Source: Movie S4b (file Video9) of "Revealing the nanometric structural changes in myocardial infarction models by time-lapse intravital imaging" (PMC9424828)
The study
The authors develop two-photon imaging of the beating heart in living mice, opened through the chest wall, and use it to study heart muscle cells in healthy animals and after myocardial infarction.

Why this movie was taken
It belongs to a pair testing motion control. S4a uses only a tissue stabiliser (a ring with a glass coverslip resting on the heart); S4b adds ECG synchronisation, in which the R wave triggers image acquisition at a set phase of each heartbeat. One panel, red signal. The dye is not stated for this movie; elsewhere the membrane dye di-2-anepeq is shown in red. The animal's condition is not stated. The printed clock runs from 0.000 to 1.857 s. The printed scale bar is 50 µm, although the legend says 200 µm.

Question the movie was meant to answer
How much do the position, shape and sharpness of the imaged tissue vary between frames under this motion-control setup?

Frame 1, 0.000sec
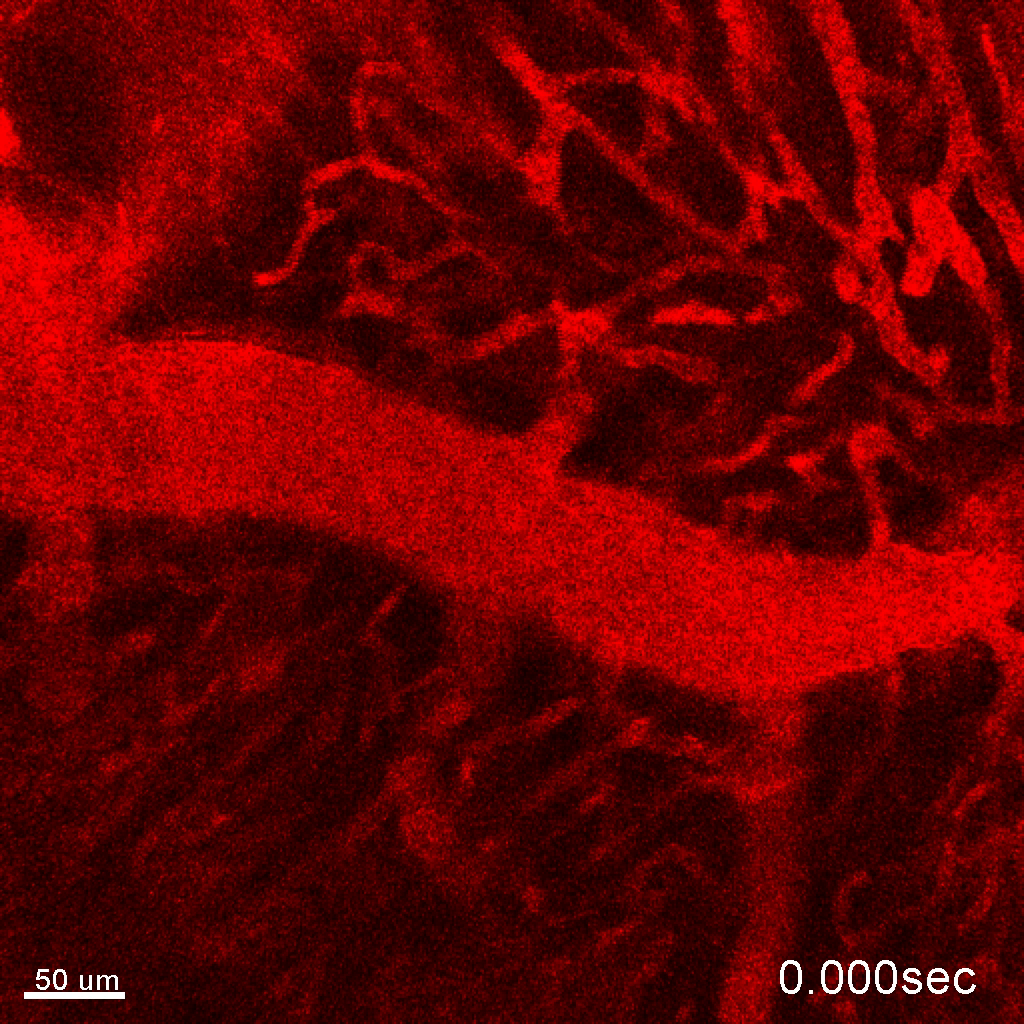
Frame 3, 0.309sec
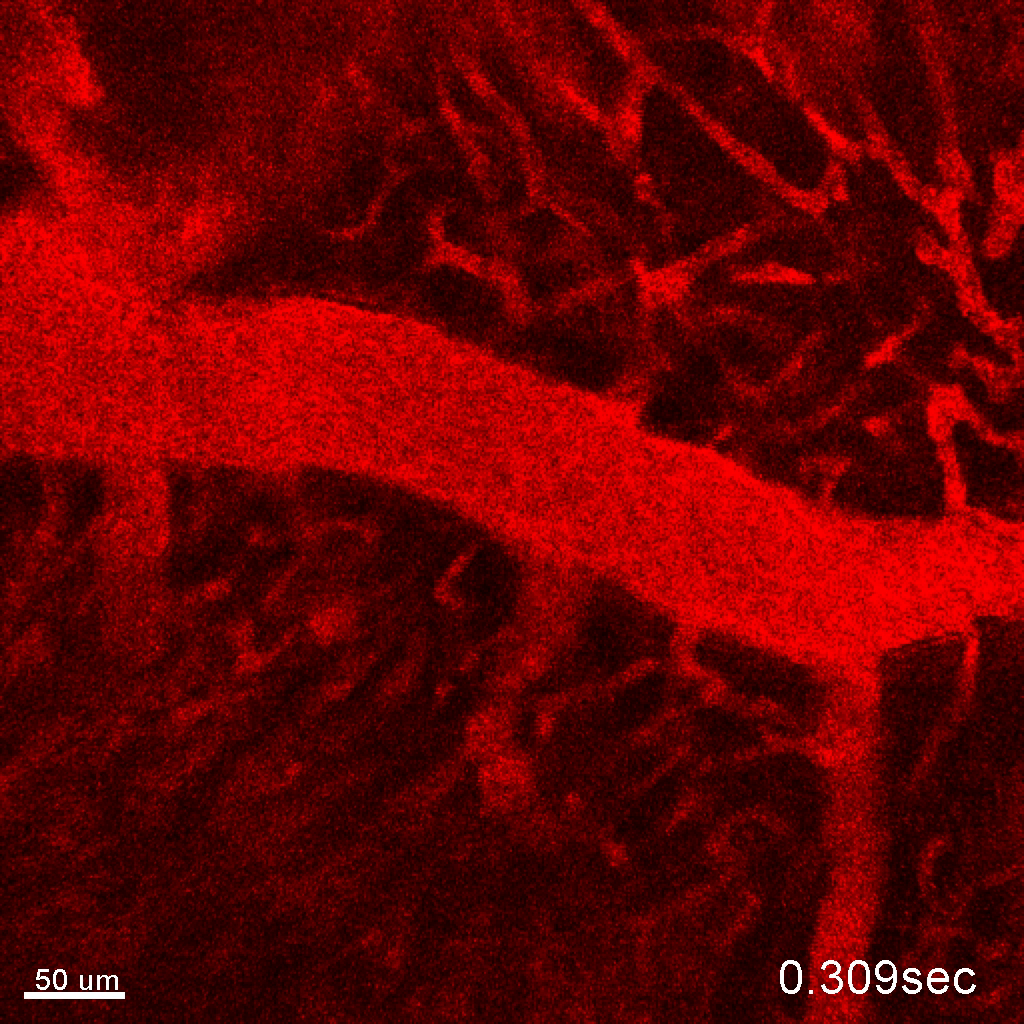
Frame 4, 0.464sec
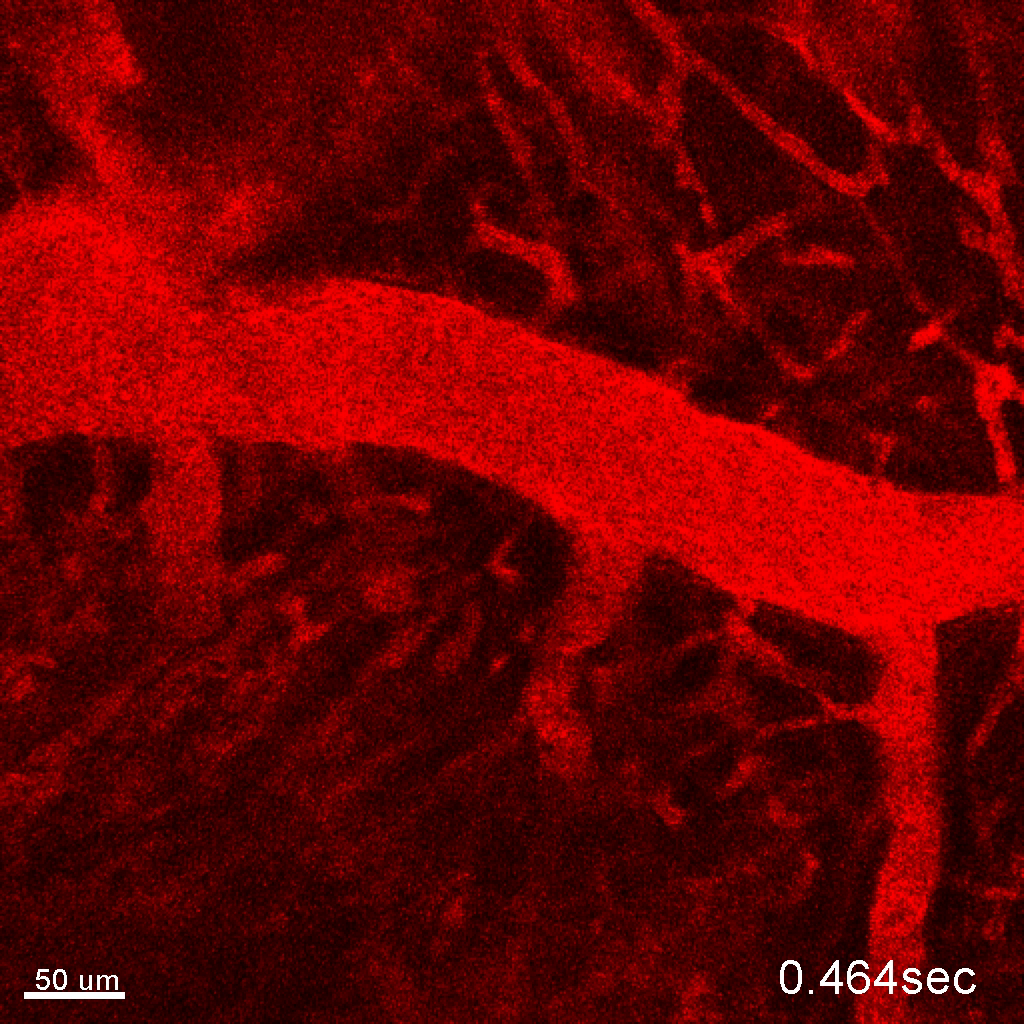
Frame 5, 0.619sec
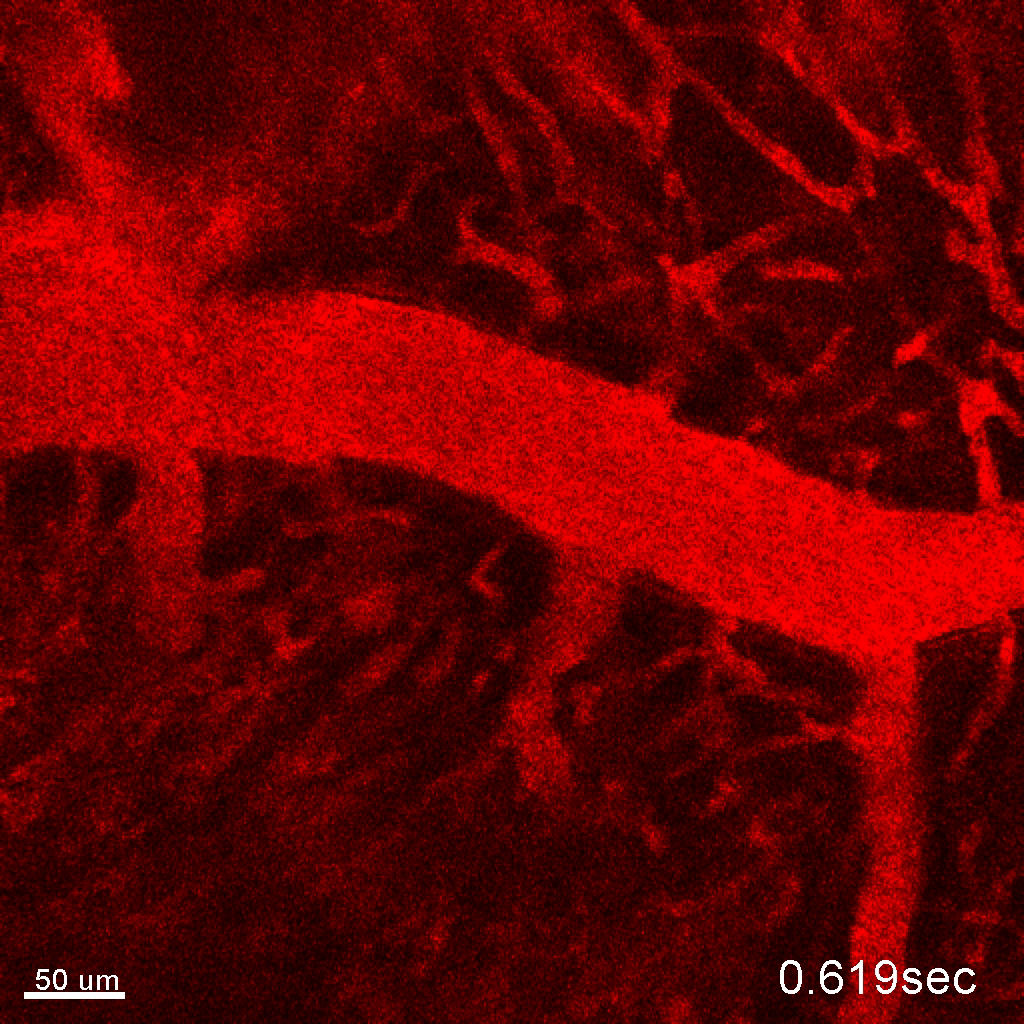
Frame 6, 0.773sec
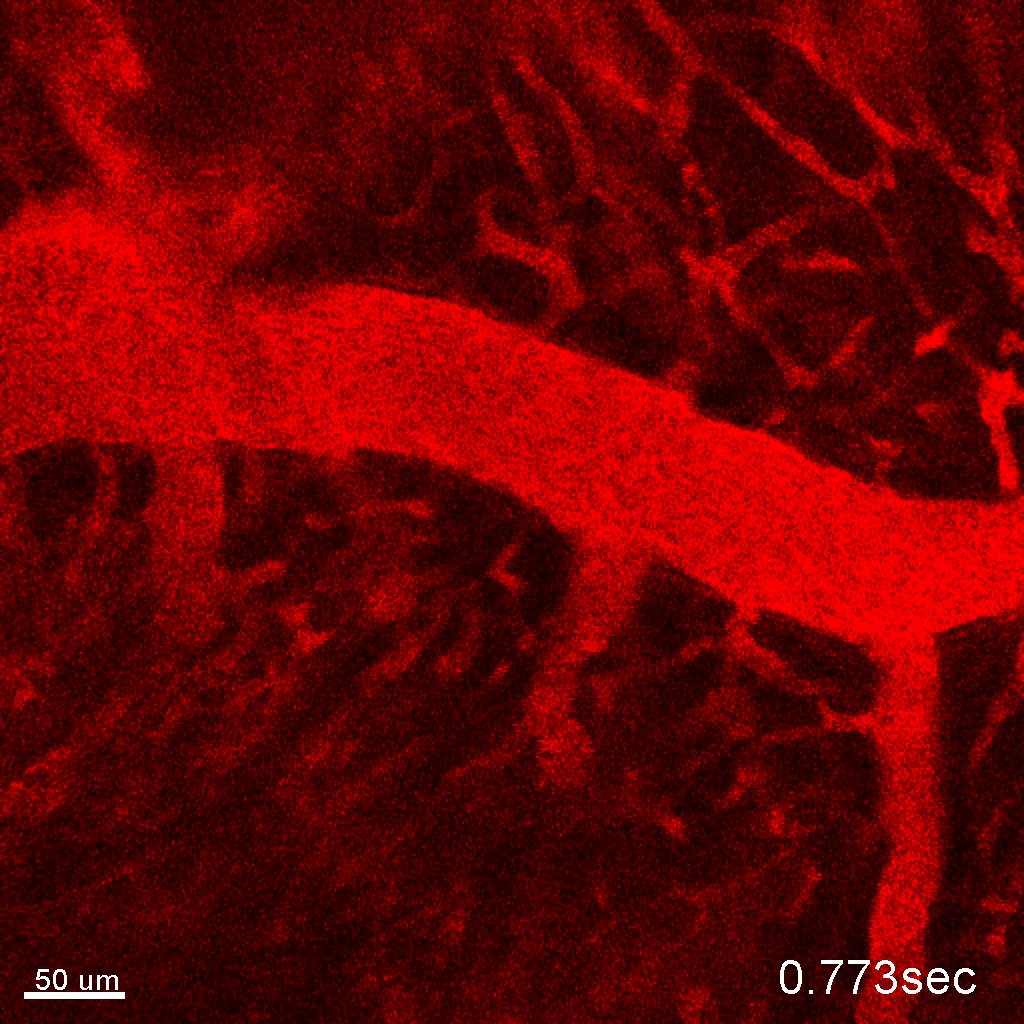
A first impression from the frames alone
Possible repeated wall cycle of about 1.24 s, with fast withdrawal and stepped return. Seen: the 1.238 s pose and plane (upper mesh and star-shaped junction sharp, lower branches indistinct) closely resemble 0.000 s. In both cases the next independent samples show the same change: the upper mesh fades and three lower branches open. The plane is lost in one step (0.928 to 1.083 s) but regained in two (1.238, then 1.392 s). Inference: 0.000 s may itself be the middle of a return from an excursion just before recording began, giving a cycle of about 1.24 s. This would suit slow breathing or ventilation, and would be faster than the 4–6 s recurrence noted for the muscle-cell movies. The match is imperfect: at 0.464 s after each resemblance (0.464 versus 1.702 s) the poses differ by tens of micrometres, and only one loss was recorded.

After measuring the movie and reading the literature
Heart slips from focus once; 1.24-second cycle unproven
Two frames of a heartbeat-triggered mouse-heart movie show nearly the same depth and pose, one of them just after the heart jumped out of view, but one jump (1 of 1 recorded) and a doubtful printed clock cannot establish a 1.24-second cycle, and uncorrected breathing movement is the likeliest, though untested, cause.

Seen: in this heartbeat-triggered movie of vessels on a mouse heart, the tissue leaves the focal plane once, at 1.083 s, and the next frame resembles the opening one. Not shown: that the wall repeats a cycle of 1.24 s. One loss (1 of 1) and one resembling pair amount to no complete cycle. The cause needs airway pressure and ECG over a longer recording, which do not exist here.

The resemblance is real. Frame 9 matches frame 1 at 0.69, next best 0.34, and the sharpness balance of upper mesh to lower field agrees, 2.23 and 2.21.

Several measurements go against a cycle. The two poses are 20-25 um apart with some shear. After frame 1 the field moves almost rigidly; after frame 9 it is compressed and lands in a different plane (ratio 1.84 against 1.11). The match between 0.464 and 1.702 s is shared by frames 5-7 and so marks a resting plane. Frames 4-7 also alternate slightly every second frame, which a slow cycle does not predict.

The clock is doubtful. Frames 2 and 11 repeat the frames before them. Supplementary Figure S4b shows what appear to be frames 1, 3, 4 and 5 at 0, 161, 310 and 470 ms (by eye), which would make the gap about 1.08 s. A missed trigger with a held image would keep 1.24 s; I cannot decide.

Neither of two long movies shows 1.24 s. Video4 blanks five times, 4.5-5.9 s apart. Between blanks its similarity recurs every 0.50 s (p about 0.01), with nothing significant at 1.24 s (p about 0.13). That 0.50 s equals 120 breaths/min, the rate given for the surgery, but the rhythm was noticed before it was tested. Video1 instead has a slow peak near 0.85 s, lost in its last third. Other animals or settings may differ.

Most likely the microscope follows the ECG and not the breath, and a respiratory movement, perhaps an occasional large one, carried the heart through the plane. Against this, a 0.5 s breath alone does not predict such rare losses, so a trigger error remains a serious rival.

That breathing must be gated as well as heartbeat, even with a stabiliser, is in print (PMC4428079), and a two-photon study sorted frames by ventilator phase (PMC6079295). What remains is a caution: the paper says synchronisation removed motion artefacts, while its movie contains a plane loss that the four-panel figure leaves out.

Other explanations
1) Missed, false or mistimed ECG trigger, so frames 8-10 lie at another cardiac phase (about 25%, alone or combined). For: two held frames, one just after each resembling episode (2 after 1; 11 after 10), and about 12% compression of frame 10. Free-running Video1 shows plane loss from cardiac motion alone within 33-100 ms. Against: frames 3-7 are stable in plane. Not testable without ECG.
2) True cycle of 1.08-1.24 s (about 5%). For: one matching pair. Against: one loss only; different path after each resemblance; no peak at 1.24 s in Video4 (p about 0.13; strength 0.096 against 0.256 at 0.50 s), nor at 0.8 Hz in Video1 (share 0.0006 against 0.038 at 1.17 Hz). Other animals or settings may differ, so this lowers but does not exclude it. Video1's slow peak near 0.85 s shows that breathing-range rhythms other than 0.5 s do occur.
3) Stage or stabiliser slip (about 3%). Against: plane regained in two or three frames.
4) Splice or encoding fault producing frame 8 (about 2%). Against: frame 9 is an intermediate pose. For: repeated frames show the record was not one new image per tick.

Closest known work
PMC4428079 (opened, passages): review stating that cardiac and respiratory motions add, the imaged plane is modulated by both, and both must be gated even with a stabiliser. Same: the proposed cause. Differs: no 1.24 s cycle, not this recording.
PMC6079295 (opened, passages): two-photon beating mouse heart, ventilated at 95 breaths/min, ECG and ventilator pressure recorded, images sorted by both phases, displacement measured. Same: breathing is a separate source of movement. Differs: has the pressure trace that this movie lacks.
PMC6207786, PMC7010807, PMC6901937: abstracts in search results only.
Left as new: only that this paper's own S4b movie contains one plane loss and two repeated frames that its figure does not show; no new biology.

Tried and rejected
A 1.1 s breathing rhythm in Video4, suggested by a check, was not supported: in a check the statistic beat its null but at a period of 11.2 frames near the search limit, driven by the bump near lag 26; after high-pass filtering the peak is 0.50 s. A check returned nothing. Video1's slow peak holds in two thirds (1.20, 1.14 Hz) but moves to 2.44 Hz in the last. A swap of Video8 and Video9 was considered because Video8 is so stable; Figure S4b rejects it for Video9. Two folders already on disk (other8, other12) were listed in a file count and tried in the viewer, which refused them; they were not read. My first version of this report misnamed Video2 (folder other7) as Video7; corrected here.

